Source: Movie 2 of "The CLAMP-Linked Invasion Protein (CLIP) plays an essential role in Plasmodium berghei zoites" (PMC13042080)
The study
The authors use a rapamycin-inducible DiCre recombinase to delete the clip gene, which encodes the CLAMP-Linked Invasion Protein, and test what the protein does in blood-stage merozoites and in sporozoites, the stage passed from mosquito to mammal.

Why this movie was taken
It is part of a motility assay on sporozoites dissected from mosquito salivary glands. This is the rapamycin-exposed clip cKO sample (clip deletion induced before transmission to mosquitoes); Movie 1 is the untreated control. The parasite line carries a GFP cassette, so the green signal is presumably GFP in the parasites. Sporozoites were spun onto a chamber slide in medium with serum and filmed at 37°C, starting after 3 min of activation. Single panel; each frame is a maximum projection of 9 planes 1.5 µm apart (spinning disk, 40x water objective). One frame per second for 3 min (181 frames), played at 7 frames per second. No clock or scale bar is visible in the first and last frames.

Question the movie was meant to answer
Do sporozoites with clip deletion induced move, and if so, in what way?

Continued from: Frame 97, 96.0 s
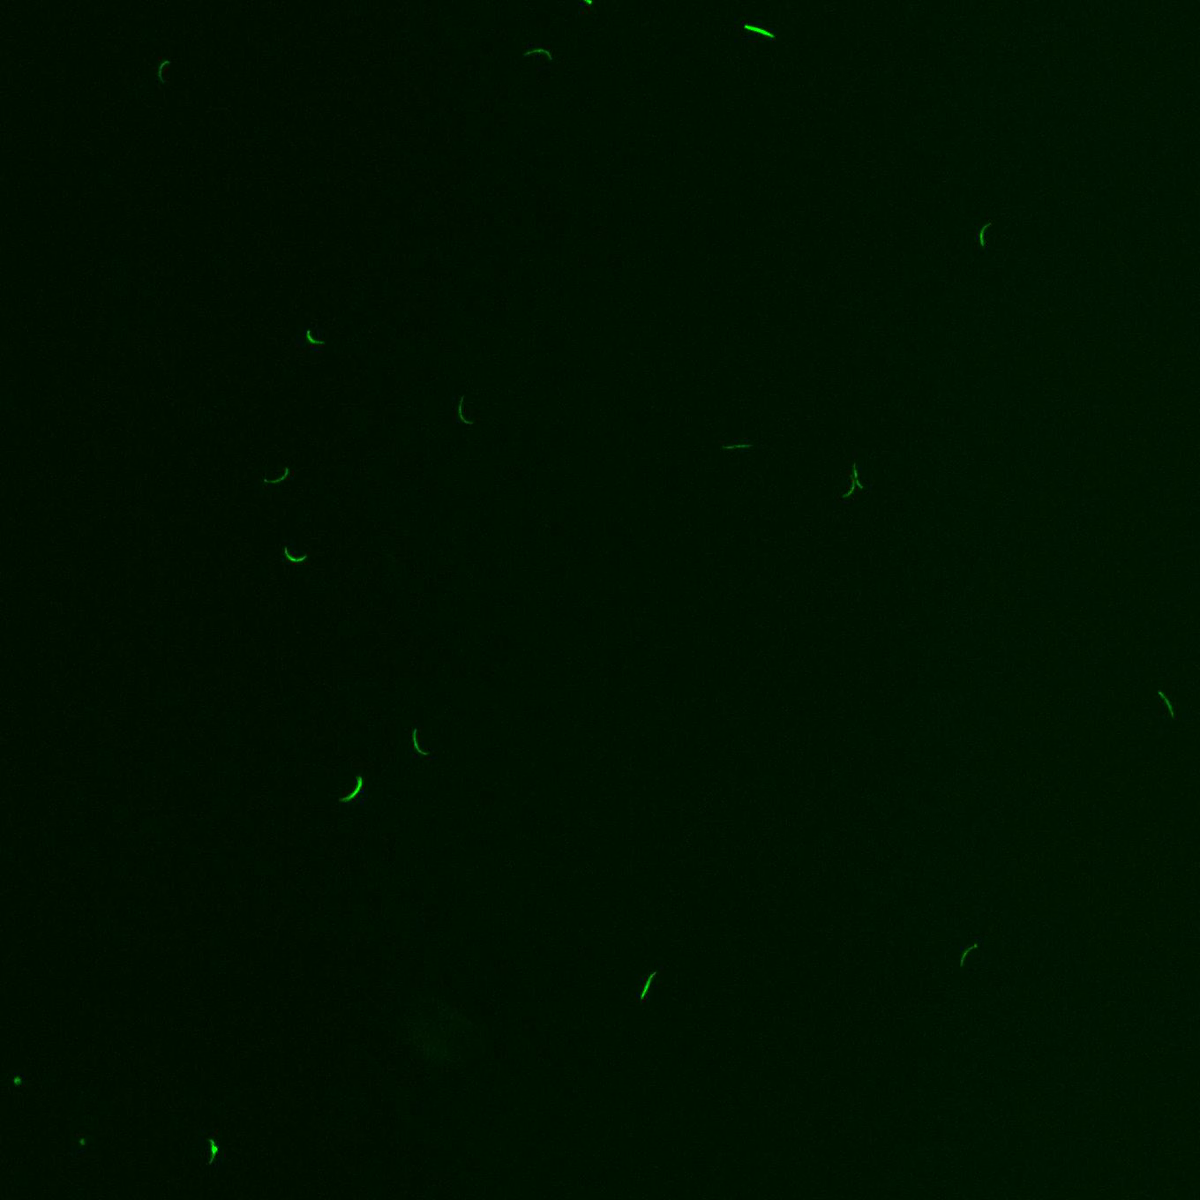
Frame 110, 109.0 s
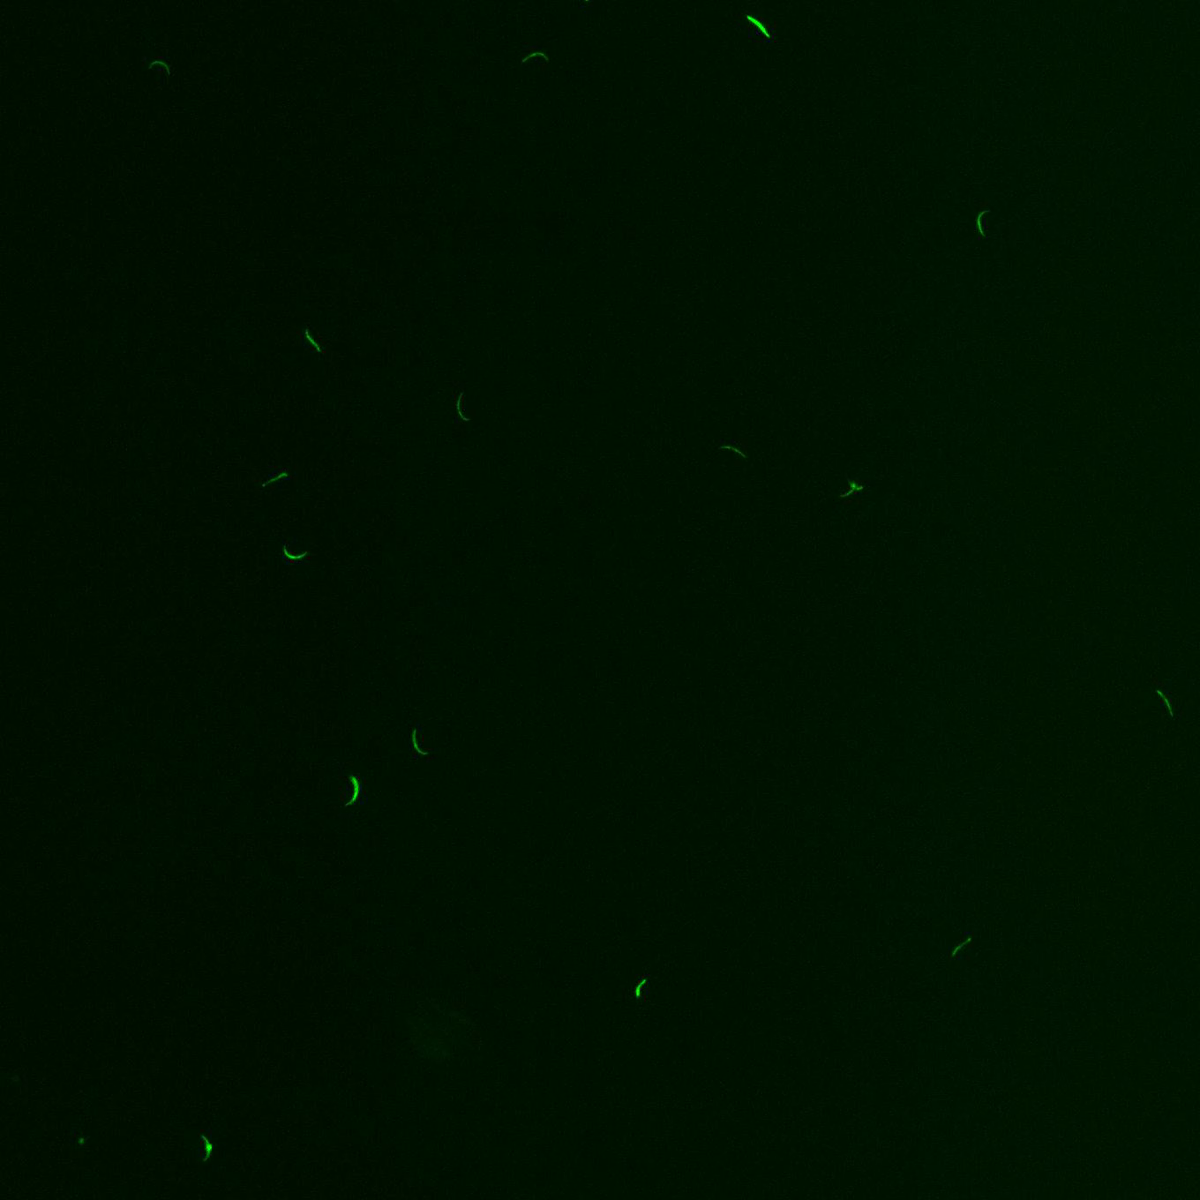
The sporozoites still do not glide, and the bright lower-left crescent, the best candidate for a weak motor stroke at 96 s, now looks more passive. It swings nearly upright by 100 s, leans slightly back by about 106 s, then rights itself again, ending with its middle almost where it began. The tight crescent on the left also rotates one way and returns. Forward gliding should build up displacement along the arc, whereas this rocking gains nothing. Thermal motion about a loose contact would explain it, though I cannot exclude unproductive back-and-forth motor activity.

Other cells turn out of plane: the two crescents at centre-left roll to straight profiles, the bright cell near the bottom foreshortens as it tips, and one arm of the cluster shortens, probably also by tipping. The upper-right cell shifts about a third of a body length along its own length, which alone could be creeping. However, it drifted the same way between 35 and 56 s while lying across that path, so it is probably being carried. One tumbling crescent has almost drifted out past the top edge.

The dim lower-left crescent does not move even as its bright neighbour rocks, so it remains probably adhered but unable to advance.

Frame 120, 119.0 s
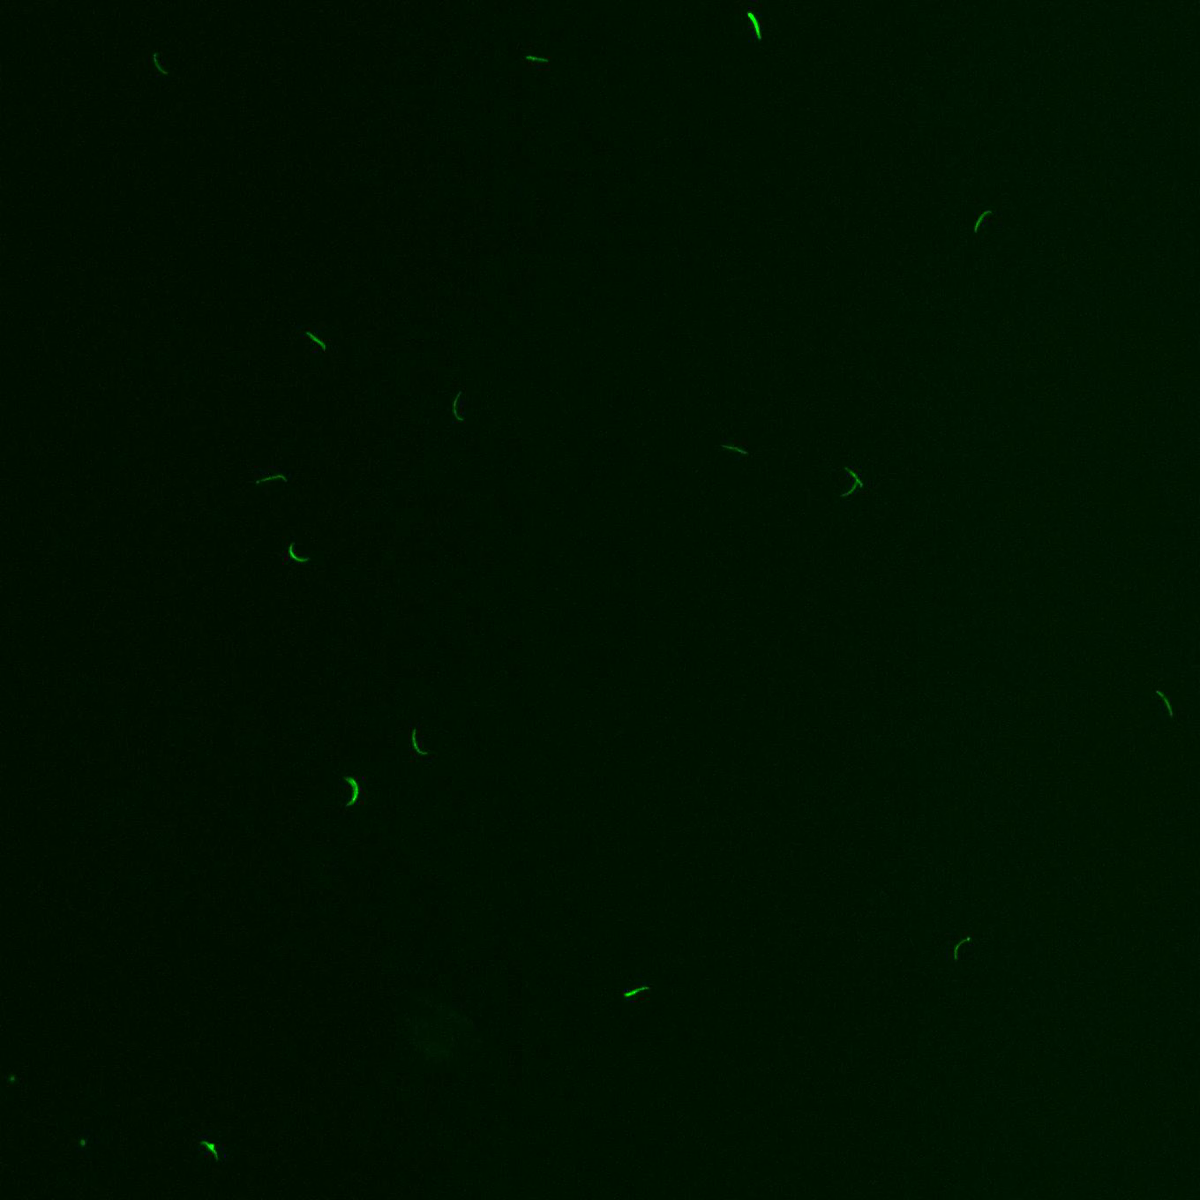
The sporozoites still do not glide. Ten seconds of wild-type travel would cover 10-20 µm, yet no cell's middle shifts more than about a quarter of a body length, while many turn or roll. The top-left crescent passes through a straight profile and opens the opposite way, so roll-over now extends to it. Its neighbour along the top flattens from an arch to a line, and the lower-right cell opens from straight to hooked.

The cluster unfolds into two arms joined at a bend, which supports tipping as the cause of its shortened arm and fits two stuck sporozoites.

The bright cell near the bottom lengthens, then swings about 30° in the last 2 s. That is brisk for a flat-lying cell's thermal rotation, but a tipped cell's outline can swing faster. A brief active flick is possible, though it brings no advance.

The bright lower-left crescent barely moves, while its dim neighbour and the right-edge cell remain fixed, probably adhered without productive traction.

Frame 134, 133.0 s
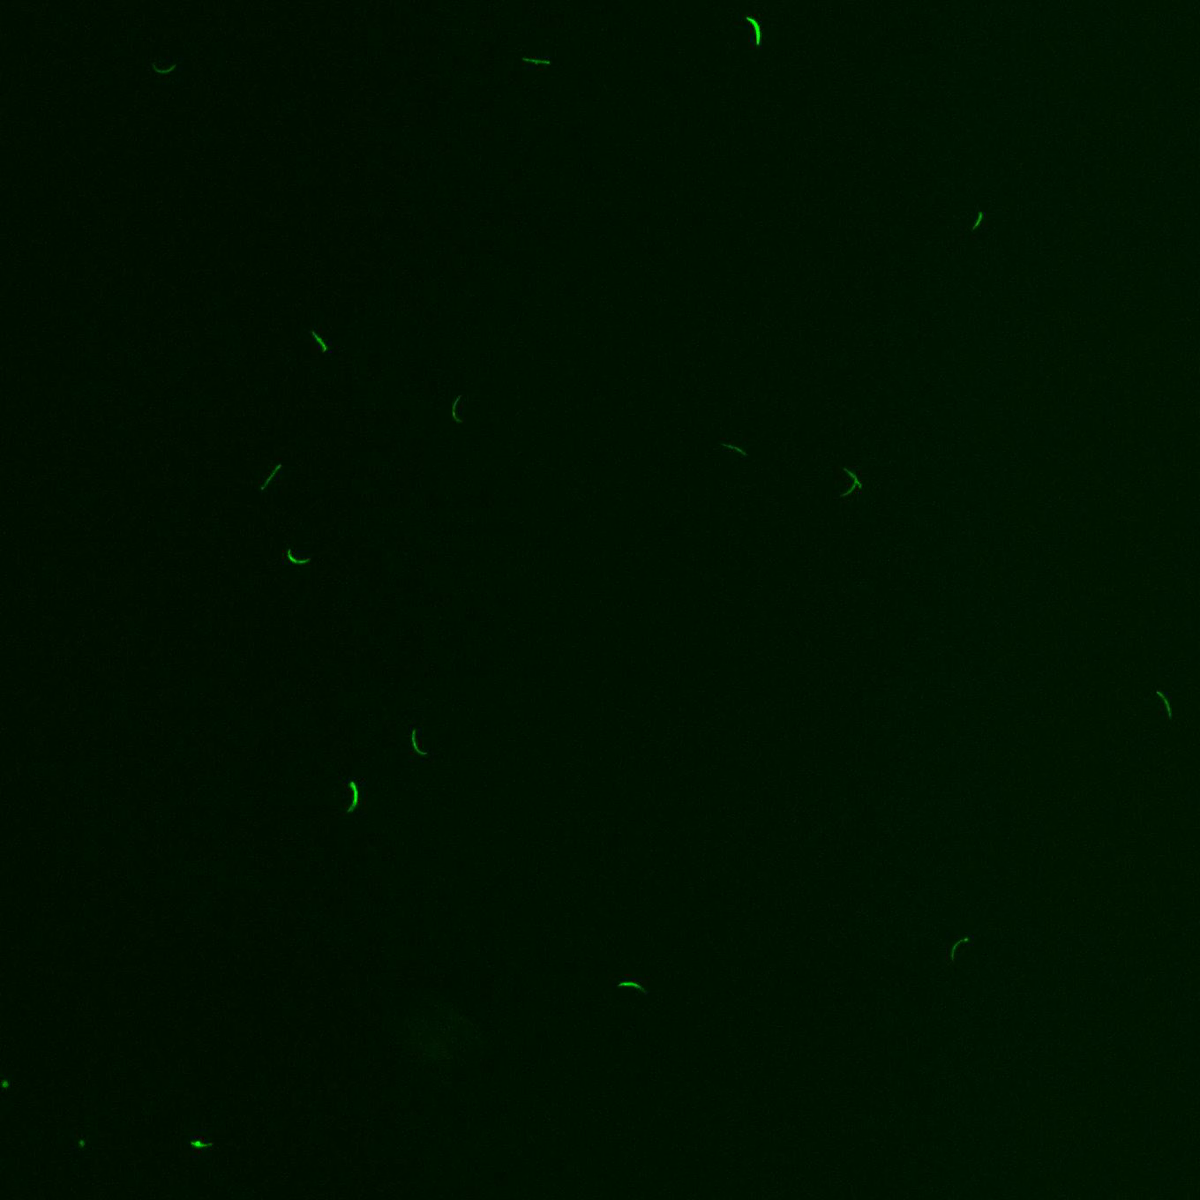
The sporozoites still do not glide; the loose ones keep turning while their middles stay within about half a body length, against the one to three body lengths of wild-type travel expected in 14 s. The bright cell near the bottom, where I allowed for an active flick, swings about 45° by 124 s, then partly swings back as its curve reopens. That reversal without advance makes passive tumbling more likely.

The dim crescent above the tight one turns steeply, mostly by 124 s, and the top-left crescent rotates nearly in place. The bright bottom-left cell shifts about a third of a body length while tumbling, little more than the round body near it, so this displacement needs no motor.

The loose cells do not share a direction here: about half, including the bright lower-left crescent, shift slightly one way while others go the opposite way or sideways. Independent thermal wandering fits that better than flow. The dim lower-left crescent and the right-edge cell hold still against this jostling, so they probably grip the glass but apparently cannot turn that grip into travel.

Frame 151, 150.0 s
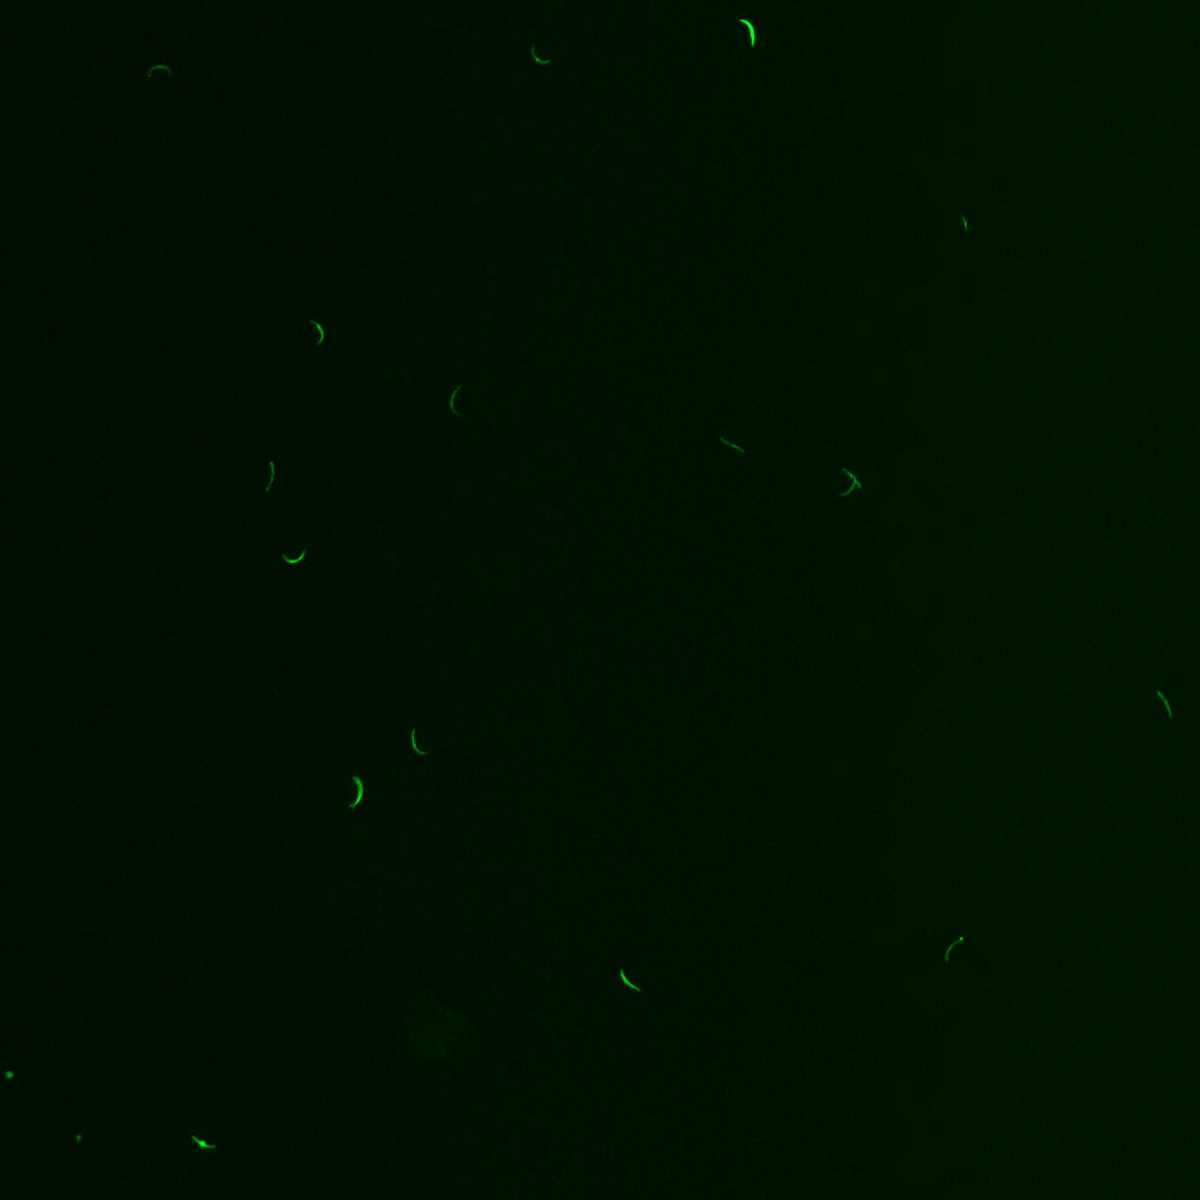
The sporozoites still do not glide: wild-type travel would be 17-34 µm in 17 s, but the farthest-moving cell, at upper right, shifts less than half a body length and foreshortens as it tips. Rolling continues instead. The top-left crescent and the bright cell near the bottom pass through straight profiles and emerge curved the opposite way, while the bright cell at the top edge rolls straight by 139 s and then returns to its earlier curve.

The dim crescent at centre-left shifts about a quarter of a body length roughly along its length, which alone could suggest creeping. However, the crescent nearest it makes a similar shift in the same direction, and most loose objects, including the round body at the left edge, share its upward part, so slight flow is the simpler explanation.

The dim lower-left crescent, the right-edge cell and the cluster hold still and are probably attached. Their block may lie after initial adhesion, in traction or in adhesion release, unless they are simply inert cells stuck to the glass.

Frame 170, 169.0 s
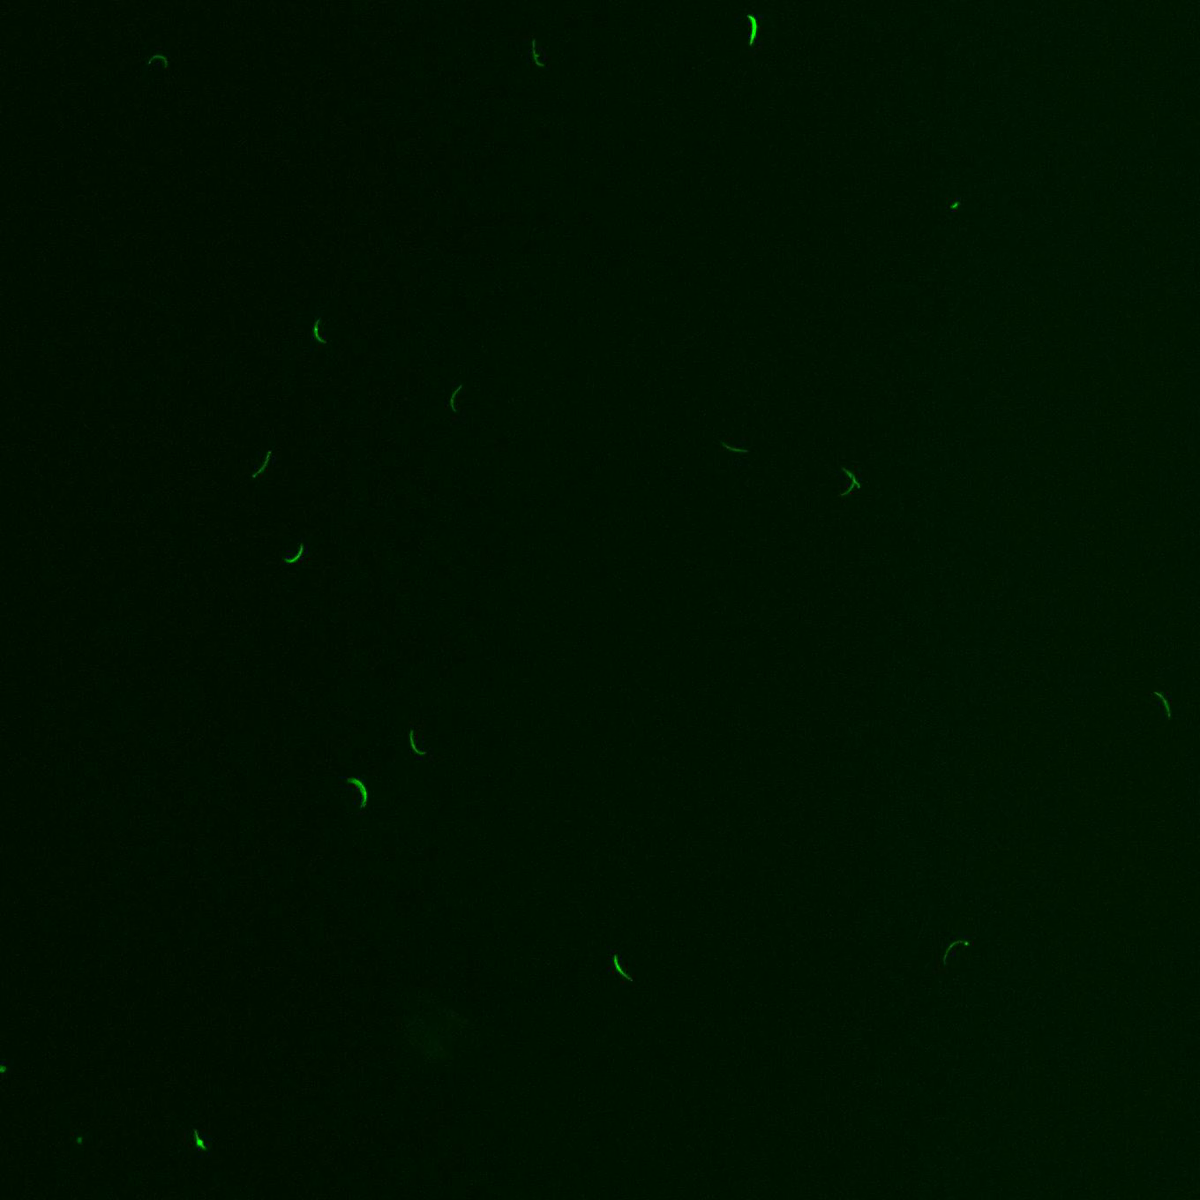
The sporozoites still do not glide, and the displacements now look more like flow. Wild-type travel would be about 19–38 µm in 19 s. The largest shift here, just over half a body length, belongs to the upper-right cell, which tips fully end-on by 156 s and keeps moving as a compact dot. It is therefore not pinned at one pole and probably hangs in the medium. The bright cell near the bottom, the dim crescent above the tight one, the top-left crescent and the round body at the left edge shift in much the same direction, as drift would predict. The dim centre-left crescent, by contrast, turns almost in place.

The upper centre-left crescent rolls through straight and emerges curved the opposite way. The bright lower-left crescent swings about 35°, partly as if sliding along its arc, but it has rocked back from such a lean before.

The dim lower-left crescent and cluster stay put. The right-edge cell also holds position but looks more curved, so its attachment probably allows some roll.

